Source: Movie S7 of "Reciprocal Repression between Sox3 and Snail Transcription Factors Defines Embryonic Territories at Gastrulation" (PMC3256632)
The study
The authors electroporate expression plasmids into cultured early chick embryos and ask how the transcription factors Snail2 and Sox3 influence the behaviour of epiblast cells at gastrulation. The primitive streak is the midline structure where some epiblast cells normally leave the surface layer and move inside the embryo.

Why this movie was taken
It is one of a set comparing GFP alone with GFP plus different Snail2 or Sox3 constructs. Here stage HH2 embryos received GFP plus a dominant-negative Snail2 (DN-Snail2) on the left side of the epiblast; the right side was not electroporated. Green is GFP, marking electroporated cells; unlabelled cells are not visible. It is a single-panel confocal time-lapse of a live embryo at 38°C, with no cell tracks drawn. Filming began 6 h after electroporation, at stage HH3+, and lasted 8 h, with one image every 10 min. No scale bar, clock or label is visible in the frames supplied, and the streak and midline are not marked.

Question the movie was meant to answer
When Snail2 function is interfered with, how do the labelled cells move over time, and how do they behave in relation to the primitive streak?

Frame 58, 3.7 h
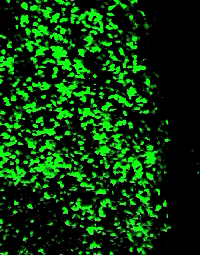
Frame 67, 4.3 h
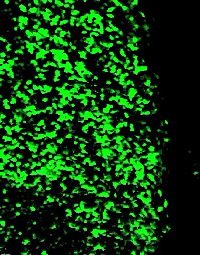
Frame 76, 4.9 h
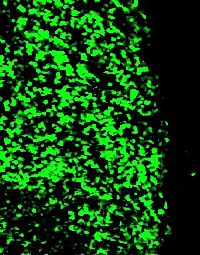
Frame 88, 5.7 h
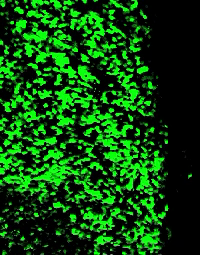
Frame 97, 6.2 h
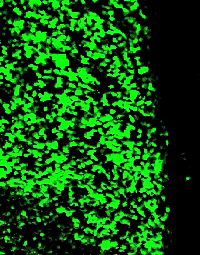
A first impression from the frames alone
The unlabelled strip shrinks between a stationary labelled border and approaching right-side specks, so tissue inside it must go somewhere. Seen: from about 3.7 h the bright lower speck and its faint companion on the far side keep moving toward the labelled tissue. The labelled border facing them hardly shifts. The strip narrows to roughly half its width, by eye, and no labelled group enters it. Inference: if the specks sit in the right epiblast, the unlabelled cells in the strip are leaving the surface, spreading along the axis or becoming narrower. Known: ingression at the streak removes cells from the epiblast. The strip may therefore be a working sink beside DN-Snail2 cells that do not enter it. That would act as an internal control against the idea that gastrulation has simply stopped in this embryo. The main weakness is that only a few specks report the right side.

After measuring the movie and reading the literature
Streak strip keeps narrowing beside Snail2-blocked cells
In one chick embryo whose left side carries a Snail2 blocker, two well-followed labelled specks on the far side keep moving toward the midline while the left labelled border barely advances, so the unlabelled strip over the primitive streak loses more than half its width, but the movie cannot show whether cells are leaving the surface there.

First, what this movie cannot show. The tests that would turn the narrowing strip into a working sink are speck depth, a streak marker and cell loss or apical area inside the strip. None can be run on one green channel with unlabelled cells invisible. The available control also did not help: in the ingressing GFP embryo late right-side tracks are mixed, 20 toward the midline and 35 away, and that measurement is itself weak.

The observation stands. Only 42 of 126 frames are distinct. In the late period 2 of 2 long-followed far-side specks move toward the labelled border, one steadily at 0.82 px per step. The border gains about 2-4 px at moderate thresholds. Over 72 analysis choices the gap ends at 0.34-0.45 of its start and the patch between border and specks at 0.34-0.52 of its area. No labelled group enters. Opposite motions on the two sides exclude drift. An earlier dim speck, frames 1-34, did not measurably approach, so the statement covers the later period only.

The authors' line in Movie S8 runs through the strip. Against a simple placement, the dark streak in Figure 4M lies left of the line in 4N, although that panel may show another field or embryo.

Lengthening of the axis by 12-26% is too little to explain the lost width. Surface change is graded: labelled tissue far from the streak expands to 1.12, the last 20 px contracts to 0.79, and the strip to about 0.42. The labelled edge therefore shares in the contraction, and the first reader's stationary border is an edge that labelled cells are still moving toward. Published flow fields at HH3 show this pattern, with negative divergence at the streak and positive elsewhere (PMC10699781).

I favour a streak still taking in right-side epiblast with some cell loss (0.55). Apical narrowing without much ingression (0.25) is the main rival: apical areas shrink near the streak, and in the Sox3 embryo, reported not to ingress, 6 of 6 gaps also narrow, though only by 6-9% over 6-12 steps. Hence narrowing is not a clean internal control for ingression.

The approach repeats cleanly in 1 of 4 testable movies. The source paper reports left-side convergence without ingression and uses the right side as control; Figures 3 and 4, the passages read and the supplement do not report right-side approach or strip narrowing. What is new is one embryo and two specks: a small case of known behaviour.

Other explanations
1. Apical narrowing, thickening or crowding without much ingression: 0.25. For: apical areas shrink most near the streak (PMC12137940); convergence continues when ingression is blocked (source); the strip also narrows in the Sox3 embryo, though slowly. Against: nothing in the movie excludes it.
2. Specks in mesoderm or another deep layer: 0.14. For: no depth; 2 isolated cells. Against: ingressed cells should leave the streak, and in the GFP control more right-side tracks go away than toward (35 v 20).
3. Axial extension alone: 0.03. For: real stretch of 1.12-1.26. Against: that would leave about 80-90% of the width; 34-45% remains.
4. Drift, repeated frames or display artefact: 0.03. For: brightening moves the border at high threshold. Against: the two sides move in opposite x directions, distinct frames only were used, and all 72 analysis variants show narrowing.
5. Weakly labelled left cells occupy part of the strip: compatible with any of these; not tested.

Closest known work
Nearest: PMC10699781 (opened). At HH3 the streak has strongly negative planar divergence from ingression and the rest of the embryo is positive. Same graded pattern; differs in being whole-embryo flow without one-sided DN-Snail2. What is left as new: the pattern beside DN-Snail2 cells, in one embryo, from two specks.
PMC3256632 (source, opened): left-side convergence without ingression; no right-side approach reported.
PMC7511600 (opened): streak ingression as a tissue sink.
PMC4029171 (opened): streak maintained as a zone of massive ingression with lateral epiblast moving into it.
PMC12137940 (opened): apical shrinkage greatest near the streak; supports rival 1.
PMC9812380 (tried, not available). PMC11087055 (search hit, not opened).

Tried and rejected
Stage drift (opposite x motions). Repeated frames (removed). Axial extension alone (too small). A sharp labelled/unlabelled contrast (the last 20 px of labelled tissue also contracts). Faint inner speck near (187,173): the follower lost it and jumped to the bright speck, so unused; the early speck's track after frame 43 was lost the same way, so only frames 1-34 are used. GFP control as a quantitative comparison: the drawn line gives false stationary tracks and right-side label rises, so its 20 v 35 is weak evidence either way. Divergence in the Snail2 movie: +0.019/step, opposite in sign to expectation, but field drift and changing brightness make it unreliable. Sox3 left tissue showed no net contraction (0.98 [0.95-1.01]) in a wider window not matched to the border.

